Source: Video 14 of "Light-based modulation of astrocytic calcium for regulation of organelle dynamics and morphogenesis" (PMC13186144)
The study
The authors use brief lamp illumination and drugs to change calcium signals in cultured primary rat cortical astrocytes, film organelles in the thin cell processes, and test how calcium relates to organelle transport and process growth.

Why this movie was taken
It is the vehicle (DMSO) control for photobleaching experiments with a calcium chelator. Astrocytes co-express GCaMP6f (green, brighter when calcium rises) and LAMP1-mCherry (magenta, late endosomes/lysosomes). Left (DMSO -): untreated; right (DMSO +): DMSO-treated. White boxes mark the bleached area in a distal process; a 561-nm laser was used to bleach a subregion, so that organelles moving in from outside can be followed. Below each image is a kymograph of LAMP1 motility, complete from the first frame. Airyscan Fast imaging, one frame every 0.5 s; printed clock 0 to 249 s. Scale bar 5 µm. The direction of the cell body is not labelled.

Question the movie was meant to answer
How do LAMP1-labelled organelles move in and around the bleached part of the process, and does this differ between untreated and DMSO-treated conditions?

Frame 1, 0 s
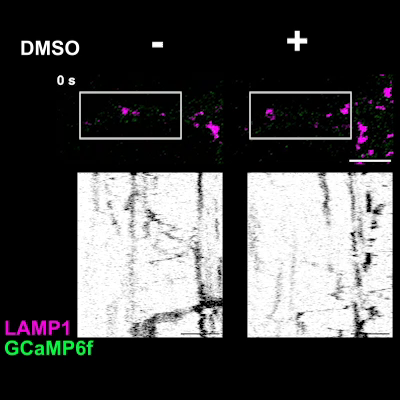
These are thin distal processes of cultured cortical astrocytes, whose late endosomes and lysosomes carry LAMP1 in their limiting membrane. In other cells such organelles travel along microtubules, driven by dynein and kinesins, and alternate between runs and long pauses, often at contacts with ER or actin. Calcium can tune this traffic through motor adaptors, tethers and the cytoskeleton, so a chelator experiment needs this vehicle control to show that DMSO alone leaves transport intact. Bleaching will dim the resident organelles in a roughly 12 µm stretch, so that bright arrivals can be recognised as coming from outside.

At 0 s both processes hold only a few small LAMP1 organelles inside the boxed stretch, while larger clusters sit just beyond one end of it. That end may be the better-stocked reservoir, though whether it faces the soma is unknown. The organelles inside are still strongly labelled, and the kymographs are darkest in their first few seconds, so the bleach has probably not happened yet. One in the DMSO-treated process looks ring-like, perhaps an enlarged lysosome or a tight cluster. GCaMP6f is faint and scattered in both, with no obvious calcium elevation. The kymographs, which already span the whole recording, show mostly near-vertical tracks, meaning paused organelles, interrupted by occasional slanted runs in both conditions.

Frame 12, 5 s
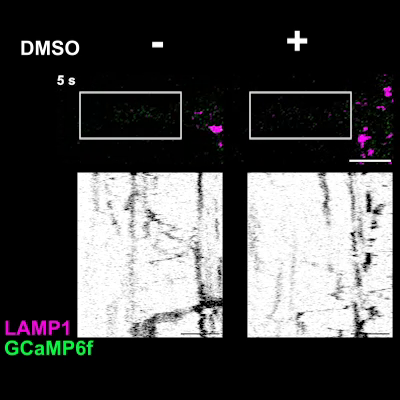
The LAMP1 organelles inside the boxed stretches have just been bleached, not carried away. In both processes nearly all of them, including most of the ring-like structure in the DMSO-treated one, lose signal together between 4.5 and 5 s, while the large clusters just outside stay bright. Transport would have shown organelles leaving one by one. The lysosomes are presumably still there, with most of their mCherry destroyed by the 561-nm laser.

Over the preceding 4 s these organelles mostly jiggled in place, with small rearrangements in the untreated pair, consistent with paused or tethered lysosomes. Faint LAMP1 specks remain at the same sites, clearest in the DMSO-treated process about 9.5 and 2.5 µm inside and just inside the border, where an organelle was already sitting before the bleach. Early kymograph tracks inside the stretch are therefore likely to be dim residents rather than newcomers. GCaMP6f stays weak, giving no sign of a calcium rise as the bleach occurs. No bright organelle has yet entered either stretch.

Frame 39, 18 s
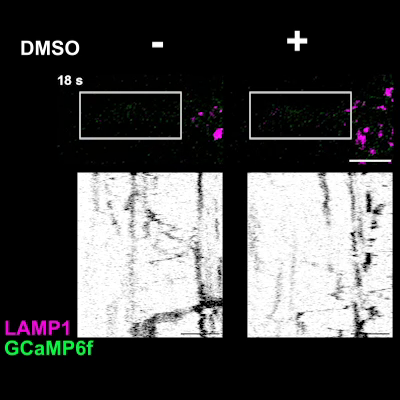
Over these 13 s the LAMP1 organelles stay mostly paused, and neither bleached stretch is refilled. In both processes the bright clusters beyond the stretch hold together, while small organelles beside them shift by about a micrometre or less. This is what lysosomes would do if tethered, or if opposing motors were balanced; the frames cannot distinguish the two.

In the DMSO-treated process, faint LAMP1 spots persist at the sites of the bleached organelles, about 4 and 2.5 µm inside and at the former ring. They are incompletely bleached residents, since no bright organelle is seen travelling in to supply them. The ring remnant separates into two spots, one staying about 9.3 µm inside and the other moving roughly a micrometre toward the stocked end, so the ring was probably a tight cluster rather than one enlarged lysosome. Another organelle stays just inside the border, where it sat before the bleach; LAMP1 signal there nearly joins organelles outside by 18 s, but nothing moves inward.

GCaMP6f remains sparse and fluctuating in both processes, without a clear calcium transient. So far, DMSO produces no obvious difference in transport.

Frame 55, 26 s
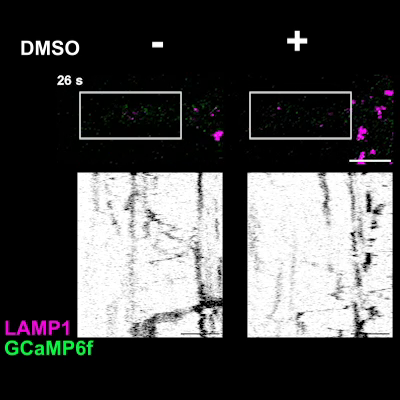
The LAMP1 organelles in the DMSO-treated process are active just beyond the bleached stretch, but this local rearrangement does not supply it. A small organelle moves about 2 µm across the process in 4 s and meets a neighbour by 22 s, and the pair stays together. The large cluster then extends into a string reaching organelles several micrometres away, and by 26 s the string has separated into two groups. This is probably motors pulling lysosomes, or a lysosomal tubule, along microtubules. Chain movement and tubule fission cannot be told apart here, nor contact from fusion.

The organelle at the border stays within about half a micrometre of it, the position it held before the bleach, so it is a paused resident rather than an arrival. Inside, faint spots about 9.3, 4 and 2.5 µm from the border keep their places, as paused or tethered residents would. The untreated process likewise shows faint central spots with no arrival, and its large outside cluster barely moves. GCaMP6f shows no clear transient accompanying the rearrangement, so nothing here ties it to calcium.

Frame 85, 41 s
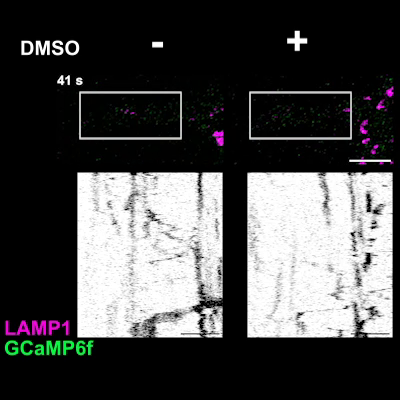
The LAMP1 organelles beyond the DMSO-treated stretch keep rearranging, and the large cluster comes apart. It is compact at 29 s, frays from about 31 s, and by 34 to 36 s a separate organelle sits at its lower end. At 41 s the two remain about a micrometre apart. Motors probably pull loosely attached lysosomes away, although fission of a larger lysosome could look similar. The border organelle stays just inside, without an inward run. Deep in the stretch, the dim fragment of the former ring creeps about 1 µm further toward the stocked end, from 8.6 to 7.6 µm inside by 37 s, and stops, while its partner stays about 9.2 µm inside. Residents can therefore still move after bleaching, and here the net step is outward.

In the untreated process, the large cluster changes shape but stays put. Inside, a faint central pair at the sites of two bleached organelles draws together near 32 s, where the kymograph track also darkens, and then separates again. With no arrival from outside, these are probably dim residents meeting and parting.

GCaMP6f shows no clear transient, so this remodelling needs no obvious calcium rise.

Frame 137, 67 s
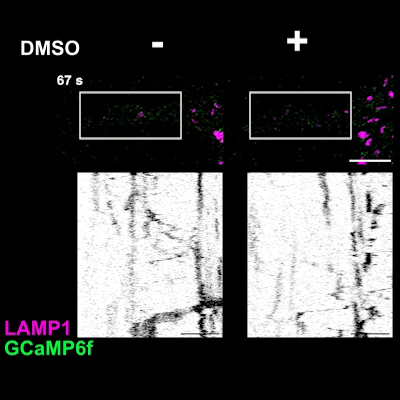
The LAMP1 organelles in the DMSO-treated process keep joining into chains and separating just beyond the bleached stretch, so there is much local movement but little net transport. The large cluster, loosened at 41 s, forms a string by 46 s and a curved arc with a side arm at 54 to 59 s. By 67 s it has split into compact bodies and several elongated ones lying roughly along the process. Repeated reversal like this fits lysosomes loosely linked and pulled by opposing motors, more than one-way dispersal, although tubulation and fission remain possible. The border organelle still holds its place, and dim residents stay near 9.2, 7.6, 3.8 and 2.5 µm inside, flickering near the detection limit.

In the untreated process, one faint central resident moves about 1 µm toward the stocked end, from 5.5 µm inside at 54 s to 4.6 µm by 62 to 67 s, so slow outward transport has probably begun inside the stretch. Its large cluster stays anchored. No bright organelle enters either stretch, and GCaMP6f shows no clear transient.

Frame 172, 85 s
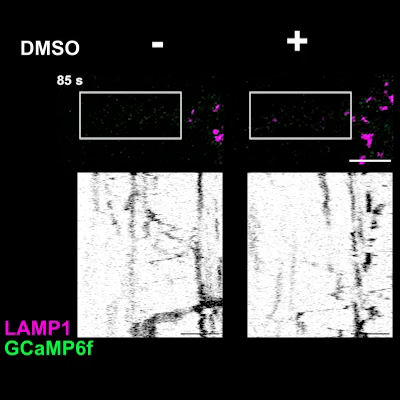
In the DMSO-treated process, the LAMP1 organelles outside the bleached stretch gather again. Separate bodies and a string at 70 to 76 s draw together from 79 s, and by 85 s the largest group is a compact, branched cluster. This renewed reversal supports loosely linked lysosomes pulled by opposing motors, although fusion cannot be excluded. Nearby, a small organelle parts from a neighbour and by 85 s has moved about a micrometre to the border, beside the one still waiting there. It may be a candidate for entry, but it has not crossed.

In the untreated process, the dim central resident continues toward the stocked end, from about 4.5 µm inside at 67 s to 3.3 µm at 75 s, roughly 0.15 µm/s, before it becomes too faint to follow in every frame. Scattered spots nearer the border at 79 to 83 s and a broken kymograph track sloping the same way suggest that it keeps moving outward, probably by motors with many pauses. Its large cluster becomes two-lobed but stays put. GCaMP6f shows no transient in either process.

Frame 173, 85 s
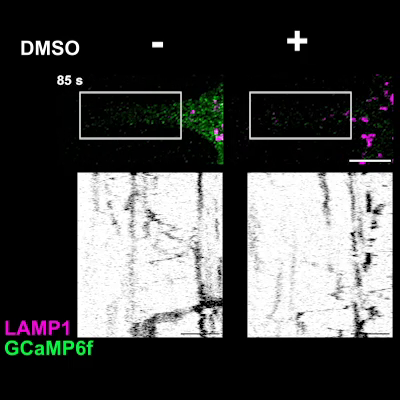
The untreated astrocyte's process now shows the first clear GCaMP6f rise of the movie, so cytosolic calcium has probably gone up. Signal jumps within the same clock second, while the background outside the cell and the DMSO-treated process stay dim, which argues against a general gain change. GCaMP6f is strongest where the process flares beyond the bleached stretch and weakens along it. Calcium may be spreading from that end, but the wider part also holds more indicator, and one frame cannot show a wavefront. In astrocytes such rises commonly come from IP3-receptor release from the ER, sometimes with entry across the plasma membrane; the source here is unknown.

The flare shows that the stocked end leads into a broader region, perhaps the soma or a branch point. Its large LAMP1 cluster keeps its place and no bright organelle enters, so any transport response has yet to appear. DMSO-treated organelles shift only slightly.

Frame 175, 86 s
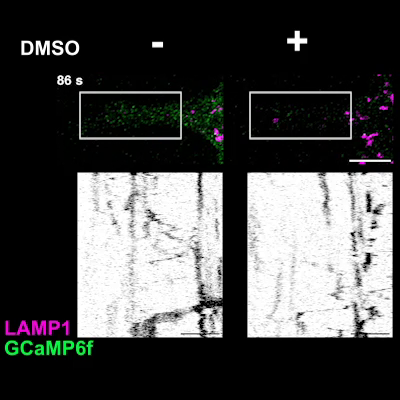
The untreated astrocyte's calcium rise now behaves as a brief wave running from the flare into the bleached stretch. At 85 s GCaMP6f is strongest in the flare and fades partway along the stretch. About a second later it peaks 7 to 9 µm inside, while the flare has already lost about 40% of its rise. This opposite change supports the spread suggested earlier, at very roughly 10 µm/s given two frames per second. A general gain change or the flare's greater indicator content would not produce it. The relative rise weakens from more than sixfold in the flare to about two- to threefold deep in the process, so calcium or IP3 diffusing from the flare may account for much of the spread; calcium-induced release from the ER could help, but is not required over so short a distance. The dimming implies that pumps such as SERCA and PMCA, or dilution into the process, are already lowering calcium.

LAMP1 organelles show no matching displacement: the large cluster stays put and a faint spot just inside the border holds its place. The DMSO-treated process shows no comparable wave, and its organelles shift only slightly. This difference cannot be attributed to DMSO from one spontaneous event.

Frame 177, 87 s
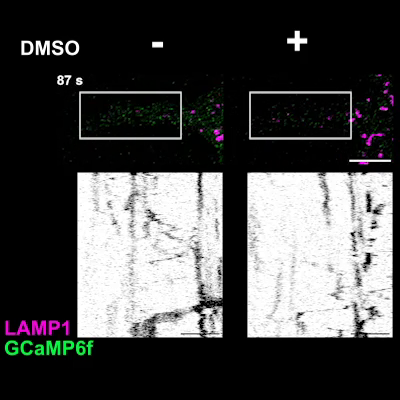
The untreated astrocyte is already ending its calcium wave. GCaMP6f falls within about a second along the bleached stretch and in the flare, leaving only a weak signal through the middle of the process. Because the far end does not brighten as the rest dims, calcium is probably being removed throughout, by SERCA into the ER and by PMCA or Na⁺/Ca²⁺ exchange across the plasma membrane. This makes simple dilution along the process, suggested earlier, less likely as the main cause. GCaMP6f takes a fraction of a second to release calcium, so the true fall may be somewhat faster.

LAMP1 organelles show no coordinated response to this brief signal. The untreated cluster stays put, and faint spots in the stretch show no continuous inward run; a small organelle appearing beside the cluster could have moved or come into focus.

The DMSO-treated process remains without a wave. Its large cluster extends an arm, continuing the earlier remodelling, while the border organelles waver without entering.

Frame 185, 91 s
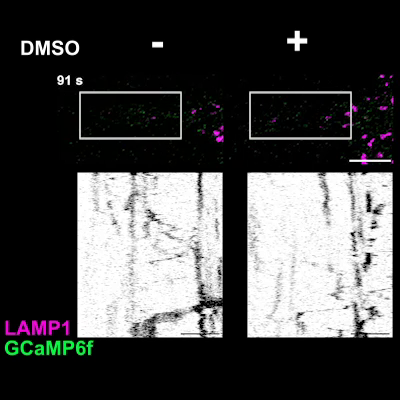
The untreated astrocyte has finished clearing calcium: GCaMP6f fades gradually after the steep drop at 87 s, retains less than a tenth of its rise in the flare by 89.5 s and is back near its earlier sparse level by 90 s. The whole event therefore lasted about 4 to 5 s, with the tail probably reflecting pumps working on a shrinking calcium load, plus indicator unbinding. Its large LAMP1 cluster remains anchored and nothing bright enters the stretch, so this brief wave has neither visibly released nor driven lysosomes so far.

In the DMSO-treated process, the extended arm separates from the large cluster by 89 s, leaving compact bodies that stay apart, again without a calcium transient. The border group resolves into three organelles, and by 91 s two lie roughly half a micrometre inside the bleached stretch. This is a small crossing, probably a short motor-driven step, and the near-vertical kymograph track there suggests no sustained run. Deeper inside, one faint spot about 9.2 µm from the border holds its place throughout, supporting a paused, dim resident.

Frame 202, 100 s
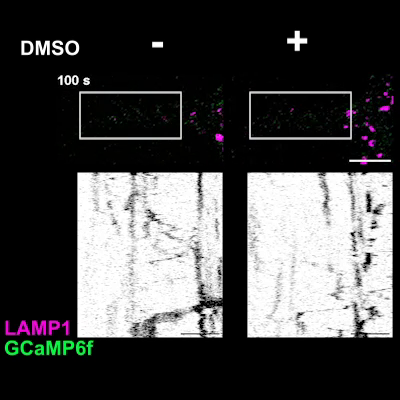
The LAMP1 organelles of the DMSO-treated process keep moving back and forth without refilling the bleached stretch. The lower border organelle holds about 0.5 to 0.7 µm inside throughout, while the upper one wavers at the border itself, so the crossing reported at 91 s goes no further. Alternating dynein and kinesin pulls on weakly anchored lysosomes would explain this. Outside, one elongated body runs about 2 µm toward the border between 96 and 100 s, while neighbours gather. Deep in the stretch, a dim resident leaves the pair about 9.2 µm inside and moves about 2 µm toward the stocked end between 94 and 100 s, at roughly 0.4 µm/s, then stops near 7 µm, while its partner stays behind. This is directed outward transport by an organelle that was already inside, rather than an entry.

In the untreated process, intermittent faint spots near the border at 95 to 100 s modestly support outward movement of a dim resident. The large cluster rounds up but stays anchored. GCaMP6f stays near baseline in both, so about 10 s after the untreated wave no delayed lysosome influx is visible.

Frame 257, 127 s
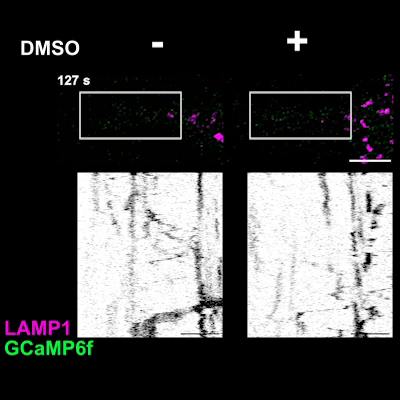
The untreated astrocyte now shows the first convincing LAMP1 entry into its bleached stretch, and it reverses on the way. An organelle leaves the small group just outside at 121 s, crosses the border at 122 s and is 2.7 µm inside by 123.5 s, moving at about 1.7 µm/s. It then runs back at about 1 µm/s and pauses roughly 1.1 µm inside from 125 to 127 s. Such speeds need microtubule motors, and the quick turn suggests that opposite motors act on the same organelle; purified dynein and a kinesin on one vesicle are enough to produce runs, pauses and reversals (PMC10662051). Without knowing microtubule polarity, I cannot say which motor drives which direction. The run starts about 30 s after calcium returned to baseline, with no new GCaMP6f rise, so a causal link is speculative. The large cluster stays anchored, so not every lysosome was released.

In the DMSO-treated process, organelles arriving from the reservoir join the border group, which reaches about 1 µm inside at 107 to 112 s and then draws back. A dim resident travels the other way, from 7 µm inside at 109 s to about 3.5 µm at 118 s, near 0.35 µm/s, and stops beside another dim organelle.

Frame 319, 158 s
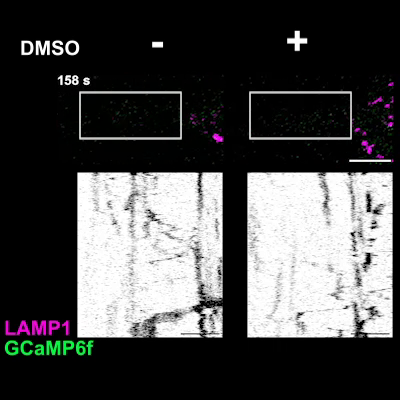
The newly arrived lysosome in the untreated process resumes its inward run, then stops. The compact LAMP1 organelle leaves its pause about 1.1 µm inside at 128.5 s, is about 3.2 µm inside at 132.5 s and reaches 4.8 µm at 135.5 s, averaging 0.5 µm/s with brief stalls. That is slower than its first inward dash and consistent with a motor-driven run. It is then lost from view, but a faint LAMP1 spot returns at the same place from about 147 s and stays there, so the organelle probably parked near 4.9 µm and dipped out of focus or dimmed. The large cluster stays anchored, so this was a single delivery, retained but without wider refilling.

In the DMSO-treated process, border organelles reach about 1 µm inside at 132 s, but lie mostly just outside by 158 s, another reversible excursion. Dim residents remain about 3.3 µm inside until 148 s, and a small organelle of unclear origin sits about 2.5 µm inside from 138 s. Beyond the border, the bodies cluster low at 148 s and partly separate again, still fitting weak linkage and opposing motors. GCaMP6f shows no transient in either process, so the untreated run continued without a detectable calcium rise.

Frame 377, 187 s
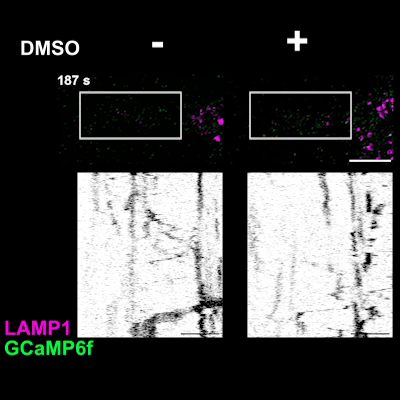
The untreated astrocyte's reservoir now reorganises beside the bleached stretch, still with no new delivery. The previously anchored LAMP1 cluster divides: its upper lobe separates from about 174 s and stands nearly 2 µm away by 183 s, leaving a smaller body in place. Motors may have pulled part of it free, although the body lies at the edge of the imaged region and could have come from beyond. From about 174 s a fine curved chain also appears, arching through the flare from the small organelles nearest the stretch back toward the bright bodies, and it stays visible to 187 s. It may be lysosomes lined up along curved microtubules, or a lysosomal tubule. The faint parked organelle about 4.9 µm inside holds its place.

In the DMSO-treated process, the lower cluster breaks into separate bodies while upper organelles gather, again fitting opposing motor pulls. An organelle sits about half a micrometre inside from 172 to 187 s. The deeper spot, 2 to 3 µm inside, has recurred there since about 150 s; it shifts to about 2.9 µm at 183 to 185 s and back, so it is a paused organelle wavering rather than a new inward run.

GCaMP6f shows no clear transient in either process.

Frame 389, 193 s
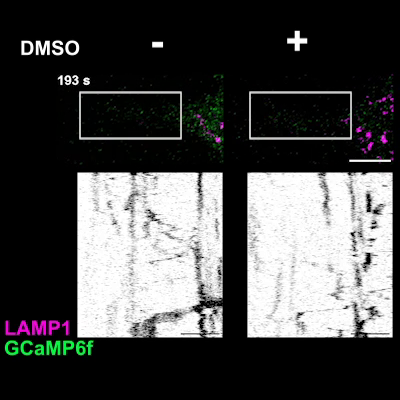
The untreated astrocyte begins a second calcium rise, about 108 s after the first. GCaMP6f is near baseline through 193.0 s, then jumps within half a second through the flare, fading across the border into the bleached stretch. The relative rise, about four- to fivefold in the flare, is smaller than the first. The flare-first pattern matches the earlier wave, so the wider region probably again holds the initiating site, perhaps with renewed ER release; its source and onward spread are not yet visible. The DMSO-treated process stays dim.

The untreated LAMP1 organelles rearrange before this rise: the arched chain straightens, and by 190 to 191 s it lies as a string running along the flare toward the lower body, while that body keeps its compact shape. Calcium therefore did not trigger the line-up. The string then dims at 192 to 193 s, probably slipping partly out of focus. None has entered yet.

In the DMSO-treated process, the deep organelle hovers about 2.2 to 2.5 µm inside until 191 s, then is lost, arguing against a sustained inward run. Another stays just inside the border.

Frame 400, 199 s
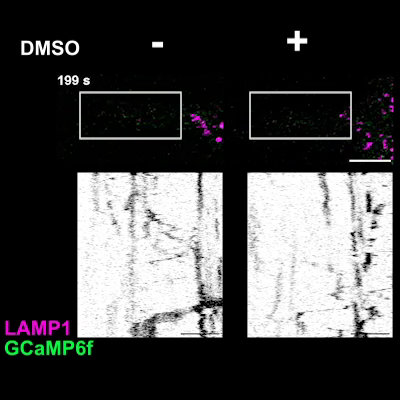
The untreated astrocyte sends its second calcium wave into the bleached stretch and largely clears it within a few seconds. By 194.5 s GCaMP6f has dimmed in the flare but peaked along the stretch, the same sequence and about the same one-second delay as the first wave, which strengthens the case for a recurrent initiating site in or beyond the flare. Most of the signal is gone by 196 to 197 s, probably through SERCA and plasma-membrane extrusion.

Its LAMP1 string becomes about four times brighter within a second of the calcium rise, then resolves into a row of bodies whose leading end lies about 1 µm outside the border. The faint organelle parked about 4.9 µm inside brightens at the same moment without moving, so much of this change probably comes from the process shifting in focus rather than from lysosomes arriving. Nothing has crossed yet. Because the string predated the calcium rise, calcium could at most have promoted a later advance.

In the DMSO-treated process, lower organelles bunch at 198 s and separate again, while a border organelle reaches about 1.2 µm inside by 199 s, without a clear calcium wave.

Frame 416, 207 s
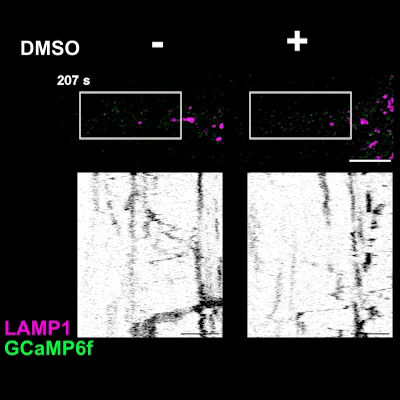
The untreated astrocyte now sends LAMP1 organelles from its string into the bleached stretch as a connected file. The row outside holds until about 201 s, its leading end reaches the border at 203 to 204 s, and by 207 s a dimmer tip lies 1.2 to 1.6 µm inside, joined by a thin strand to a bright body still outside. The tip advances at roughly 0.4 µm/s, close to the slower part of the earlier single entry, so motors are probably pulling either lysosomes in single file or a lysosomal tubule. This begins the thick kymograph track. It follows the second calcium wave by about 10 s, but the first wave had no such sequel, so causation remains open.

In the DMSO-treated process, a spot appears about 2.5 µm inside at 200 s and hovers there. It is probably the border organelle that lay 1.2 µm inside at 199 s, since it keeps the same lateral position, though the organelle lost earlier cannot be excluded. A second waits about 1.1 µm inside from 202 to 205 s, then moves to 2.2 µm by 207 s, passing the first on a neighbouring path and following an inward-sloping kymograph track. This entry occurs without a GCaMP6f rise, so vehicle treatment has not blocked inward transport.

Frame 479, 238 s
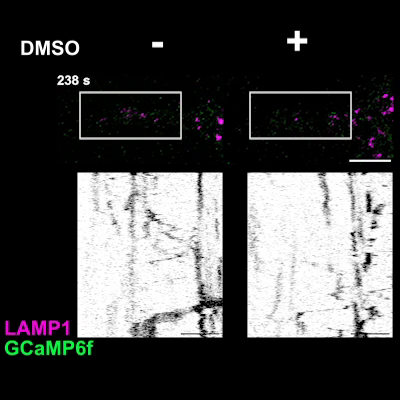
Both astrocytes now deliver LAMP1 organelles deep into the bleached stretch and hold them there, the clearest refilling so far. In the untreated process, the file clears the border by about 213 s, leaving a small organelle behind outside. Its front advances at about 0.4 µm/s to 4 to 5 µm inside, then stalls from about 217 to 225 s at the spot where the single organelle had parked, while its rear catches up. The front then moves on to about 7 µm by 231 s. Its length stays near 3 to 4 µm, and it becomes a beaded string that looks like separate spots in some frames. This favours lysosomes travelling together over a single tubule, although breakup of a tubule is possible. The stall probably reflects tethering or motor detachment, perhaps at an obstacle on the track.

In the DMSO-treated process, one organelle runs from 1.4 µm inside at 206.5 s to 6.0 µm at 210 s, about 1.3 µm/s, then creeps to 6.5 µm and pauses near 6.5 to 7 µm. Another remains about 2.5 µm inside, joined by fainter spots.

GCaMP6f shows no clear transient in either, so this transport continues without a detectable calcium rise, and DMSO spares long, fast inward runs.

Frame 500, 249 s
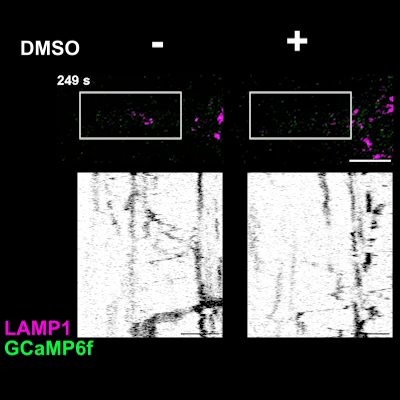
Both astrocytes end the recording with lysosomes held inside the bleached stretch, one of them running deeper. In the untreated process, the delivered LAMP1 organelles form a beaded string about 4 to 7.5 µm inside at 240 s, then loosen, and their rear edge slips back to about 3 µm from the border. By 249 s a bright group lies about 4 µm inside, with fainter organelles deeper. The file therefore stretches and partly retreats while staying together, which fits loosely linked lysosomes wavering on weak tethers or opposed motors.

In the DMSO-treated process, the deep organelle stays about 6.6 µm inside until 244.5 s, then resumes its inward run: it lies 7.1 µm inside at 245 s, 9.0 µm at 247 s and 10.7 µm at 249 s, about 0.9 µm/s. It fades in a few frames, so focus loss hides part of the path. The organelles near 2 µm stay in place, wavering and fainter at the end.

GCaMP6f shows no clear wave in either. Both processes thus show long pauses with rare inward runs, giving no sign that DMSO blocks transport, though one process each cannot exclude subtler effects.

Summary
Lysosomes and late endosomes in these astrocyte processes mostly sit paused or waver locally, and rare inward runs carry a few long distances. Known microtubule motors and tethers probably produce this pattern, though neither was imaged. Bleaching at 4.5 to 5 s dims LAMP1 organelles inside the boxed stretch and leaves the stocked reservoir bright. Until about 120 s the reservoirs rearrange, most visibly in the DMSO-treated process, with little net entry, while dim residents in both stretches drift outward toward the reservoir. In the untreated process, one organelle darts in at 121 s at about 1.7 µm/s, reverses, pauses, then resumes at 0.5 µm/s and probably parks about 4.9 µm inside. From 203 s a connected file enters at about 0.4 µm/s, stalls near that spot from 217 to 225 s, reaches about 7 µm by 231 s, and loosens by 249 s. In the DMSO-treated process, repeated small crossings reverse, then one organelle runs at 1.3 µm/s to about 6 µm inside by 210 s, pauses, and runs on at 0.9 µm/s to 10.7 µm by 249 s. GCaMP6f reports two brief waves in the untreated process (85 to 90 s and 193 to 197 s), each strongest first in the flare beyond the stretch and reaching 7 to 9 µm inside about a second later, and none in the DMSO-treated process.

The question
The movie answers this partly. LAMP1 organelles show the same behaviours in both conditions: long pauses, reversible steps at the border, outward drift of dim residents, and rare sustained inward runs followed by pausing. The frames at 121 to 136 s and 203 to 238 s show the inward runs for the untreated process, and those at 206 to 210 s and 244 to 249 s for the DMSO-treated one. DMSO therefore does not abolish inward transport. The untreated process delivers a larger group, while the DMSO-treated reservoir is busier; the fastest runs are similar, 1.7 and 1.3 µm/s. One process each cannot separate treatment from normal variation. Dim residents, focus loss and unknown microtubule polarity also limit counts of entries and prevent assigning anterograde or retrograde direction.

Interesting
First, the untreated process fires two flare-first calcium waves about 108 s apart, suggesting a recurrent initiating site in or beyond the flare. I am fairly confident of the order, less of the site. Faster, wider imaging with IP3-receptor block or removal of external calcium would test its source.

Second, lysosomes enter as a file 3 to 4 µm long that stalls, stretches and regroups, perhaps a linked convoy rather than a tubule; confidence is moderate. Its front pauses where an earlier arrival had parked, which may mark a tether or obstacle. Photoactivating one member, or imaging with a luminal dye and microtubules, would show whether they share a lumen or a track.

Third, the file enters about 10 s after the second wave, but the first wave has no such prompt sequel and the DMSO-treated runs have no detected wave. In the untreated process of the companion chelator movie, an organelle also runs in and back out between calcium rises. Calcium may promote entry only when lysosomes are already lined up, as they were here from about 174 to 191 s, before the second wave. This is speculative, and a focus shift at the second wave exaggerates the apparent response; evoking calcium rises at random times and scoring entries against cluster shape in many cells would test it.

